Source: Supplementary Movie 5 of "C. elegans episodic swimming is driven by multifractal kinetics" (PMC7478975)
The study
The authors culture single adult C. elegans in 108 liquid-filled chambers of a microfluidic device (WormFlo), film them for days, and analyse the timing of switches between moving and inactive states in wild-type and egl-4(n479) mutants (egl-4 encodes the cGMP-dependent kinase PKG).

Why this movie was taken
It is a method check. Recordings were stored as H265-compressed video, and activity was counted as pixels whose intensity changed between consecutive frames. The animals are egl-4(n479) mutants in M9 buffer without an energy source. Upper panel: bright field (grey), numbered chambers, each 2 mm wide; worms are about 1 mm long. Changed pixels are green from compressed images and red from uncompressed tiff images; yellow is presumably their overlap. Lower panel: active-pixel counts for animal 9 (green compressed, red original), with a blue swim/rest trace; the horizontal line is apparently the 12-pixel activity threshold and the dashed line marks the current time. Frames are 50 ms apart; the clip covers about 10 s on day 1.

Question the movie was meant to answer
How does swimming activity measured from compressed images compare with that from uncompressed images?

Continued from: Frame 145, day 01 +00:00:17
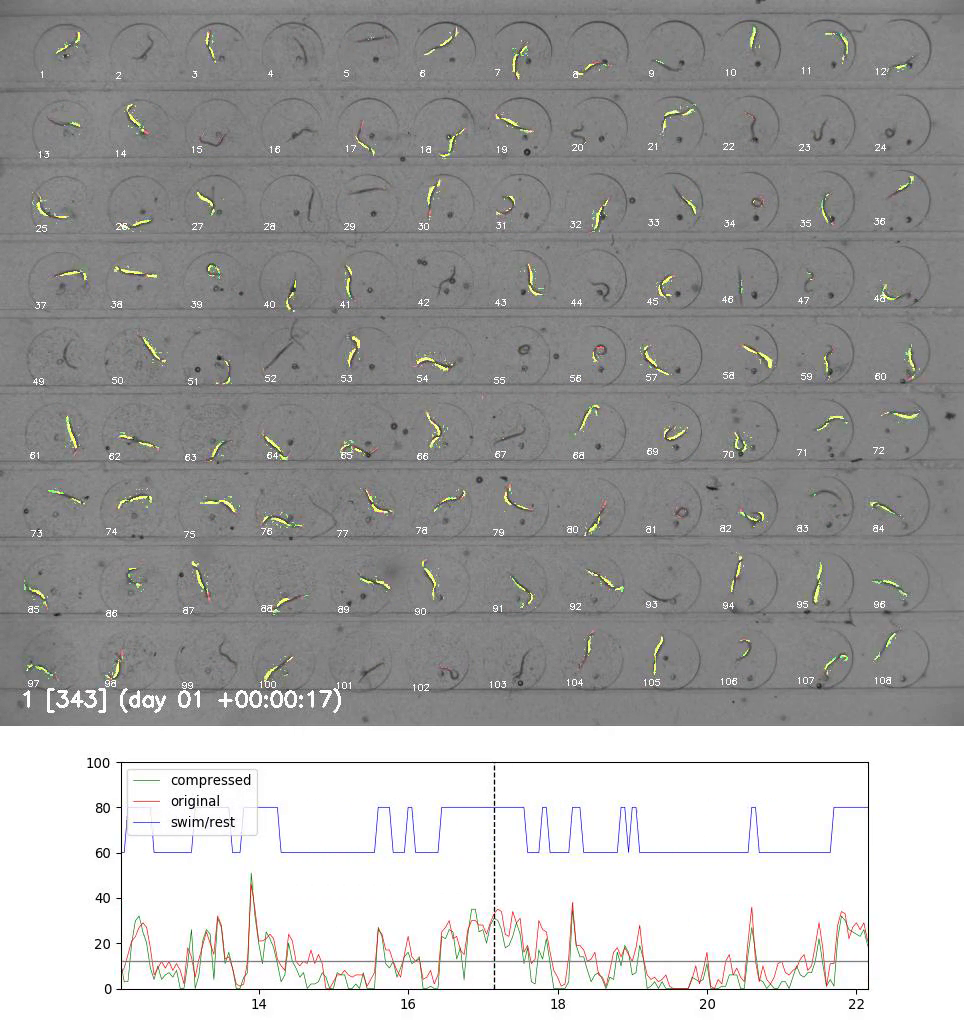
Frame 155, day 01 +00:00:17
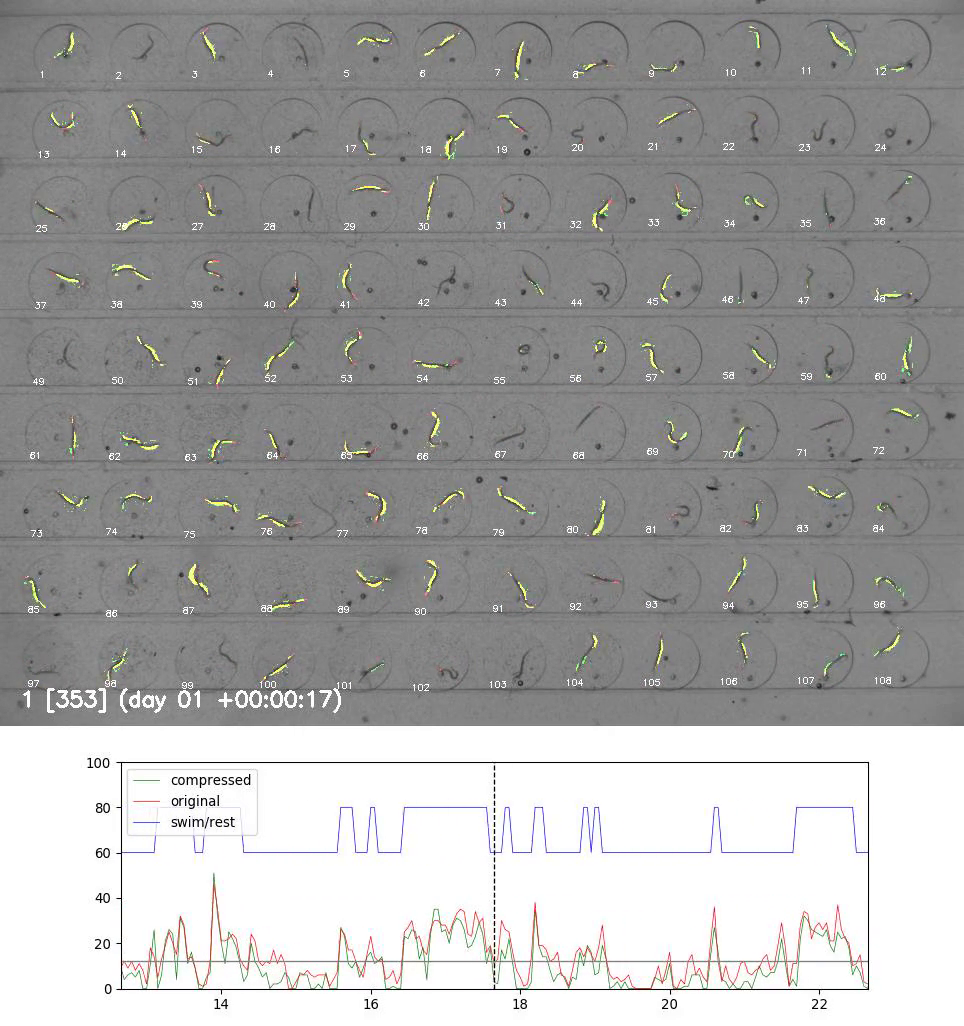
Worms 5, 29, 52 and 83 are moving again along much of their bodies within half a second, so their recent stop was a lull rather than sustained quiescence. Worm 91 shows a shorter one: it bends, is almost unmarked for about 0.1 s, then moves again, perhaps as it passes a turning point in the stroke. Worm 89 deepens steadily from nearly straight into a U, probably as contraction builds along one side. Worms 34, 39 and 81 open their rings, while 84 folds up.

Activity fades in 35, 59, 68, 71 and 97, and 92 keeps only faint marks. Worm 105 still moves, supporting a true bout. Worms 2, 23, 28, 55 and 93 remain still.

Worm 10's bout weakens near 17.65 s, but the versions differ: the compressed count falls almost to zero while the original only dips to about threshold. Worm 10 is still marked, so the scored rest here is probably weak movement that compression misses rather than a full stop. Worm 9 has begun moving again on its own schedule.

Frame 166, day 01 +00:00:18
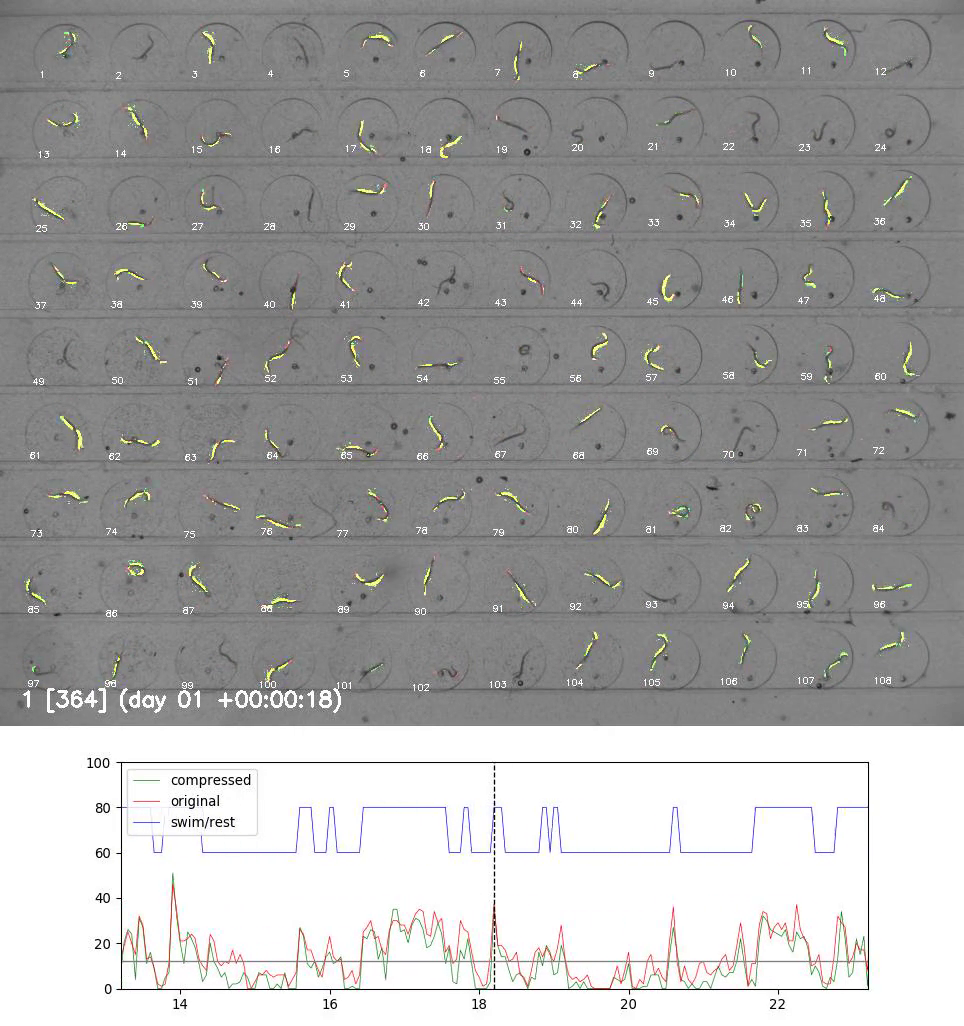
Motor drive returns in 35, 59, 68, 71 and 92, whose bodies are active again within about half a second, so their fading was another lull. Worm 91 slows, lies almost still and fairly straight for about 0.3 s, then restarts; this looks longer than a stroke's turning point and is probably a brief drop in drive. Worm 90 passes its bend to the opposite side and nearly straightens, continuing its rhythm, and 105's bout persists.

Coiling changes hands: 56 opens from a ring into a curve, while 82 and 86 close into rings yet keep moving. Activity fades in 9, 12, 70 and 84. Worms 2, 23, 28, 55 and 93 remain still.

Worm 10 pauses near 18.0 s, then both counts jump together from near zero to above 30 at 18.2 s, so compression preserves this burst. Worm 9 lies still at that moment, showing how independently neighbours switch. Worm 101's compressed-only marks vanish and return half a second later without a posture change, probably a coding artefact.

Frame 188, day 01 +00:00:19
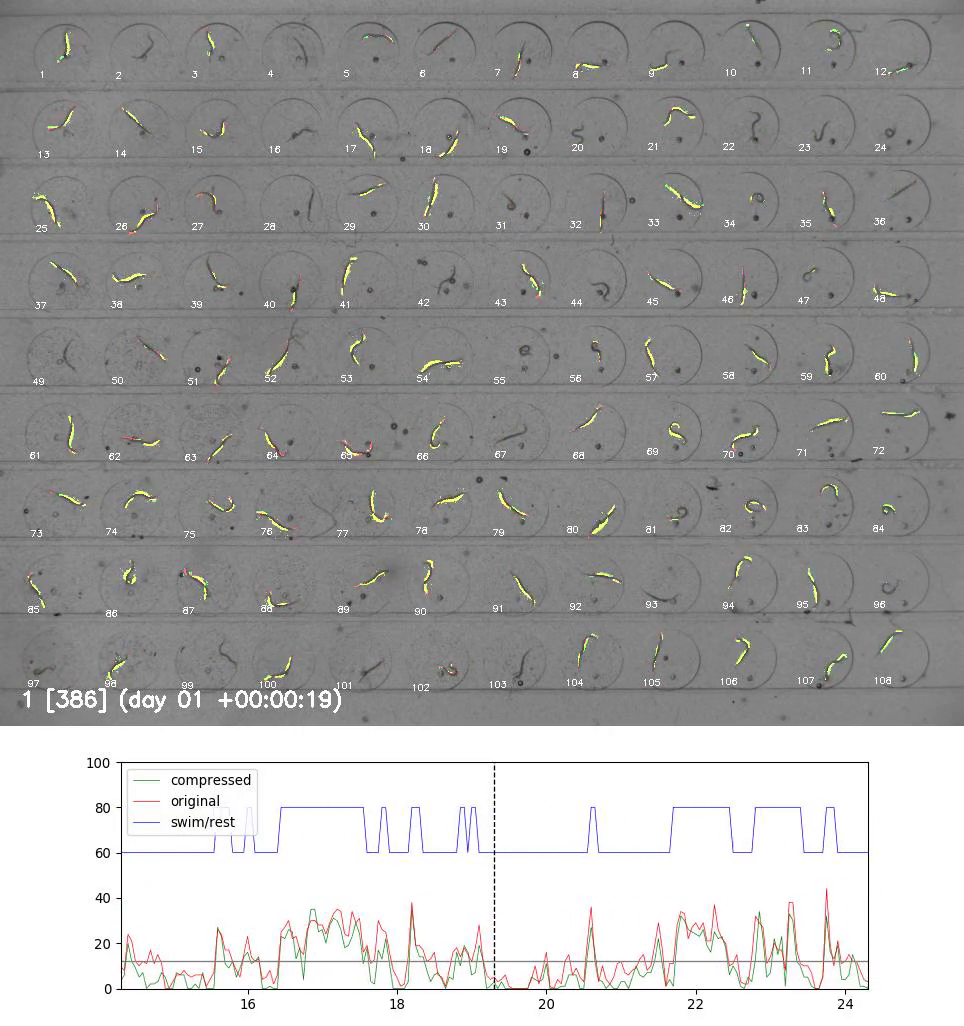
Worm 94 repeats a bend rather than alternating cleanly: one end hooks, the body straightens and is nearly unmarked, then the same end hooks the same way within about 0.35 s, with no clear opposite bend between. Motor drive probably dipped before restarting contraction on that side. Worm 92 keeps changing curvature, and 105 is still moving after more than three seconds, so its bout is well established.

Worms 12, 70 and 84 move again, so their fading was a lull, while 21 builds a strong bend from a straighter body. Worms 34 and 96 instead close into rings without marks, and 36 and 97 nearly stop. Worm 55 shifts for about 0.1 s inside its coil and is still again, so some motor drive persists. Worms 2, 23, 28 and 93 remain still.

Worm 10 makes two brief bouts near 19 s, then drops to near zero in both versions; the compressed count shrinks the last peak but captures the stop. Worm 9 moves for much of the same period, including after worm 10 has stopped.

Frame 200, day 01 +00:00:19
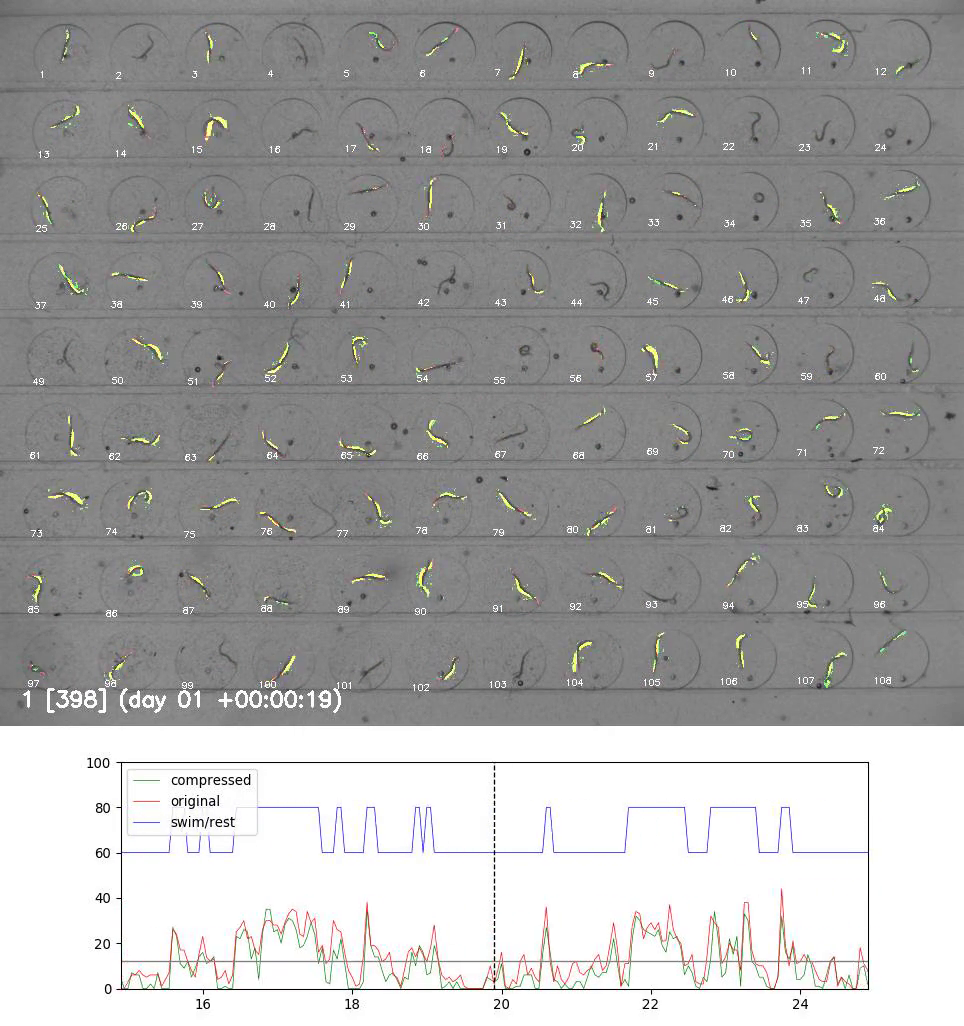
Worm 104 makes repeated bends toward the same side: one end hooks sharply, the body extends until it is nearly straight, and a similar hook returns about 0.3–0.4 s later. As in worm 94 earlier, contraction on that side is probably pulsing without a full opposite half-stroke. Worm 94 itself now straightens from its hook, and 91 folds into a strong bend and begins to unwind.

Worm 102 opens from a tight coil into an arc, and 96 leaves its ring, so that coil was a pause of about a second. Worm 36 also becomes active, and worm 20, which has been changing its S shape slowly, now moves enough to be marked by both image types. Worms 9, 59 and 63 fade, while 27 and 70 fold up. Worm 105 slows for about 0.1 s but resumes its bout. Worms 2, 23, 28, 55 and 93 stay still.

Worm 10 rests: its body is unmarked and both counts lie near zero until about 19.8 s, so the two versions agree on this pause; a slight rise afterward stays below threshold.

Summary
Adult egl-4(n479) worms swim by alternating body-wall muscle contraction between opposite sides, a rhythm known to depend on motor neurons and stretch feedback. In 34 worms with a clear repeat the beat takes about 0.65 s, or 1.5 per second; worms 90 and 92 show it at about 1.4–1.5. Between about 10 and 20 s roughly 75 of 108 worms are active at any instant, but individually: many slow for a fraction of a second and restart, so motor drive seems to fluctuate separately in each animal. Worm 105 lies coiled, twitches from the start, opens and recloses, then breaks out near 15–16 s and keeps swimming for more than four seconds. Worm 55 is still for about 4.8 s, moves for about one, then coils and stops. Worms 38, 82 and 102 also coil and uncoil, so coiling is not rest in itself. Worms 2, 28 and 93, among others, hold essentially one posture. Worm 23 looks still but unfolds from an S to a J over several seconds, mostly without marks. Loss of EGL-4 therefore does not make every animal swim continuously.

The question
Partly answered. The plotted counts belong to the worm in chamber 10 (ID 9 counted from zero), not chamber 9. Compressed and uncompressed counts rise and fall together (correlation about 0.9): near zero at 9.2–10 s, a shared peak at 13.9 s, a long bout at 16.4–17.6 s, and rest before 19.8 s. Compression thus preserves strong movement and most onsets and stops. In this worm it counts about a fifth fewer pixels. Single frames fall on the same side of the 12-pixel threshold about 85% of the time; most disagreements are weak movements missed by compression (10.6, 14–15 and 17.65 s), few are added. The swim/rest trace closely matches the compressed count averaged over about 0.25 s. Overlays show both errors: worm 31 is marked only in uncompressed images at 13.9 s, while unmoving worms 99 and 101 briefly gain compressed-only marks. Such marks rise across the array every half second, which fits video coding, though this movie's own encoding could contribute. Neither version registers very slow movement such as worm 23's. Only one animal is plotted, so error rates for the population remain unknown.

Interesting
1. Worm 105 twitches and opens repeatedly before sustained swimming. Motor drive may need to recruit enough of the body before the rhythm holds, or the coil may mechanically hinder it. The sequence is clear, the cause a guess. Calcium imaging of motor neurons and muscle during many breakouts, with optogenetic stimulation of coiled worms, would test this.

2. In the study's wild-type recording without an energy source (Movie 1), only about 33 of 108 chambers are active at any instant, against about 75 here, yet the wild-type beat, about 1.7 per second, is close to the mutants' 1.5. Loss of EGL-4 may change how often worms swim more than how fast they beat, fitting shorter quiescent bouts reported for egl-4(n479) [PMC2834598]. Confidence is moderate: one recording each, different imaging. Matched recordings of wild-type, mutant and rescued worms would test it.

3. Worms 2, 28 and 93 stay immobile while many pauses last under a second, and worm 55 shows that stillness of several seconds can end. Motor lulls and longer quiescence may be distinct states; reported quiescent bouts in liquid last minutes even in egl-4 mutants [PMC2834598], so ten seconds cannot separate these from injury or death. Longer recordings, pharyngeal pumping and gentle stimulation would; fitting pause durations would test for two states.

